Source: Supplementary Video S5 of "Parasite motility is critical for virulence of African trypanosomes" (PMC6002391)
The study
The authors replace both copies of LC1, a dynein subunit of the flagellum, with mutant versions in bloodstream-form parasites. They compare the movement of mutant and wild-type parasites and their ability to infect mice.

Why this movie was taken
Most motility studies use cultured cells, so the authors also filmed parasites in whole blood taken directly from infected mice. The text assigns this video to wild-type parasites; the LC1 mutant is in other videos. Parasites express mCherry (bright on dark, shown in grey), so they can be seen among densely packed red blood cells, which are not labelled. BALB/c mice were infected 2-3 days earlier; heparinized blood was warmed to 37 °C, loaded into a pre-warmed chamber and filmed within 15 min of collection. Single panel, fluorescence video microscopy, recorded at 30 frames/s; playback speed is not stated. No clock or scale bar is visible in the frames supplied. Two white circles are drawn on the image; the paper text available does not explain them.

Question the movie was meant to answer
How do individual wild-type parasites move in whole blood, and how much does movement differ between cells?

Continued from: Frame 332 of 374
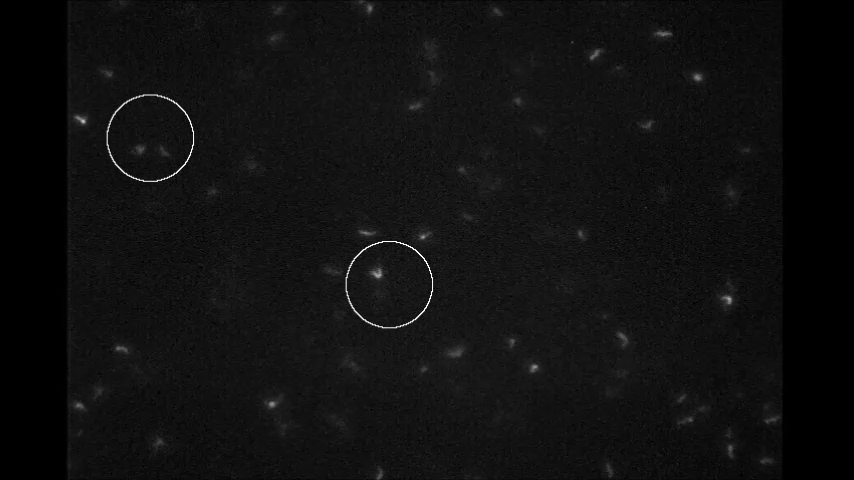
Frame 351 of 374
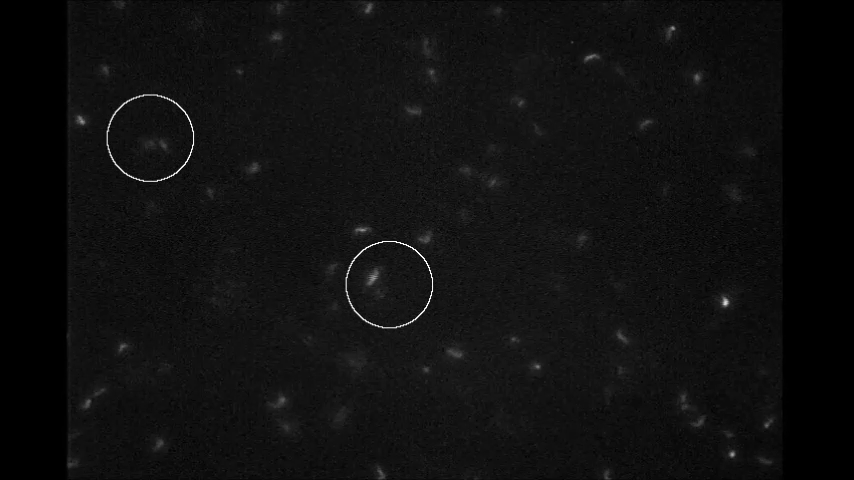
The central parasite unfolds again while creeping onward, so this cycle of bending adds only about a quarter of a body length. Its V stays compact for about 0.2 s at real-time playback, opens into a C and then an arched hook, and straightens into a slanted rod. The small shift continues the course it took up in the last interval. The rod's comb-like stripes look like video interlacing of a fast-moving body, so some of the fine "zigzags" I described may not have been real bends.

Its upper-left neighbour shows active bending clearly, going from a rod through an L, a shallow wave and an arch, then almost flat again in place.

The climbing cell to the right appears to have made only a brief run: it now blurs and slips slightly back. In the side circle, both signals dim and their gap narrows by about half a body length, consistent with neighbours shifting in depth. A lower-right parasite also moves about half a body length, while a cupped one at the far right shortens to a spot.

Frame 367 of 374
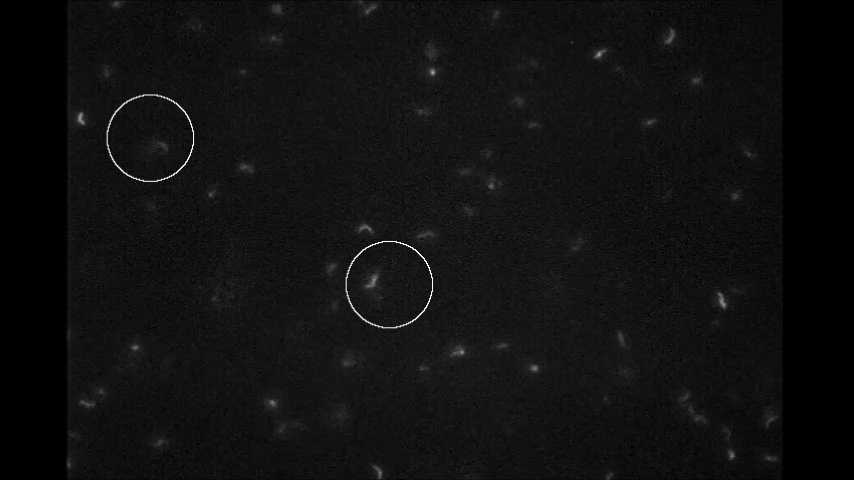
The parasites continue as they have behaved throughout, bending constantly, travelling little and differing clearly between cells. The central parasite keeps one steep axis while its ends bend in turn: its upper end hooks, the body straightens, the lower end hooks, and an upright S then tilts back to a slanted rod. Its centre creeps about a quarter of a body length in about 0.5 s at real-time playback, still in the direction of its lower end. Bends forming at both ends could mean beats that partly cancel, or a body held between red cells.

One parasite at the lower left clearly advances, by roughly two-thirds of a body length, while shortening to a spot. It is the upper of the two signals that came apart there, and its former partner stays where it was. A cell right of and below the central circle flexes and lengthens but hardly moves, so the advance is the swimmer's own rather than flow.

At the far right, a spot opens into an upright rod within about 0.3 s and stays extended, as a tilting or uncurling cell would. In the side circle, the two signals fade into haze and one faint arc returns, leaving neighbours versus division unsettled.

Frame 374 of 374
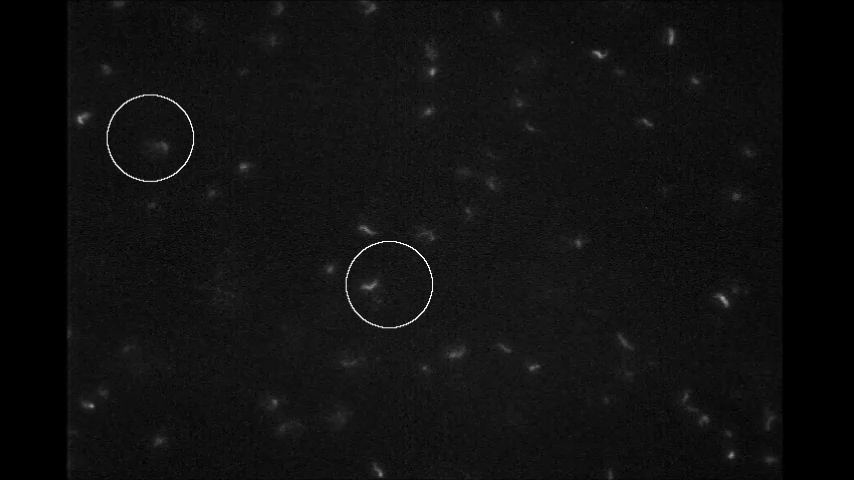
The central parasite again shows what looks like a single bend passing along its body, like the one followed during its first advance. The bend starts near the lower-left end, grows into a V at mid-body and moves a little beyond it, leaving the cell a shallow crosswise check. This takes about 0.2 s at real-time playback. The centre slips about a fifth of a body length, roughly against the bend's direction and toward the end where it started, which has led for the last 2 s. That fits a tip-to-base beat pulling the cell slowly forward, but the tip is unresolved and rolling could mimic it. In other work, forward-swimming cells beat about 18 times a second (PMC3499580), so this bend is either unusually slow or a slower flexing of the whole body; at 30 frames/s faster waves would be blurred or missed.

Its upper-left neighbour changes from an arch to a slanted wave in place, while a curved parasite at the upper right straightens. The lower-left runner fades to haze, probably leaving focus. The side-circle signals blur into a compact patch, so their relationship stays unresolved.

Across the roughly 10.4 s recorded, wild-type cells bent constantly, yet travel was slow or brief and differed between individuals.

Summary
Bloodstream-form trypanosomes swim when dynein bends the attached flagellum and cell body. From other work, tip-to-base bends pull the cell forward, while reversed beats make it tumble and turn (PMC3499580). These wild-type parasites bent throughout the 10.4 s recorded, but mostly reshaped and turned rather than travelled. A companion blood movie of the study has a clock running at 30 frames/s, so playback is probably real time.

The central parasite's small steps added up to a continuous, curving path. It advanced about 1.2 body lengths in 1.7 s (frames 93-145), crept on until it lay two body lengths from its start, swung through a wide turn, crossed back 1.6 body lengths in about 3 s (frames 213-308), then moved another body length toward its starting side. It ended about one body length from where it began. During the first advance a bend ran from its leading end to its rear in about 0.3 s, and a similar bend appeared near the end. The upper side-circle parasite ran about a body length in 0.5 s, paused, resumed and ended about two body lengths away. A lower-left cell moved nearly two body lengths in the last 4 s. Many others stayed almost in place. Without common drift, flow does not explain these movements.

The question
Largely answered in relative terms. Individual wild-type parasites in blood bend, turn and tilt continually; the best movers manage about one body length in a fast second and about half a body length per second when steadier. Cells differ clearly: of about 50 signals that could be followed nearly throughout, roughly a quarter got more than one body length from their start and a third stayed within half. The central cell's upper-left neighbour and the compact cell near the upper right changed shape but stayed within about half a body length. No cell made a long straight run. This is far from published work in which about 90% of parasites in fresh infected blood swam persistently, reaching about 30 µm/s (PMC3499580). Speeds here lack a scale, depth movement hides some travel, crowded signals may be confused, red cells are invisible, and this movie alone cannot show LC1's contribution.

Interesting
1. The central parasite swims slowly through a wide turn instead of leaving. Red cells may cage or deflect it, or occasional reversed beats may keep turning it. The path is certain; the cause is not. Tracking cells with labelled red cells, at different dilutions, would separate these explanations and test why so few swim persistently here.

2. Parasites switch between rods and compact spots, the central one in about 0.2 s (frames 213-231), and some fade independently. They probably roll, tilt or curl in three dimensions, so flat tracks may underestimate motility. Most visible shape change is slower than five cycles per second, whereas published forward beats run near 18 (PMC3499580). At 30 frames/s faster waves may be blurred or missed. Fast volumetric imaging with a flagellar-tip marker would show whether the bends in frames 125-136 and 367-374 run tip to base.

3. Both circles hold more than one signal. The central cell leaves behind a faint, hazy, stationary signal, probably another parasite out of focus. The two side-circle signals separate, merge and separate again, and the lower one also shifts by about a body length. Their centres were once nearly two body lengths apart, more than daughters joined at their posterior ends (PMC4159584) should allow, so neighbours are likelier; confidence is moderate. At the lower left one signal became two, which could be overlap or division. DNA and flagellar labels would distinguish these and show whether division limits travel.

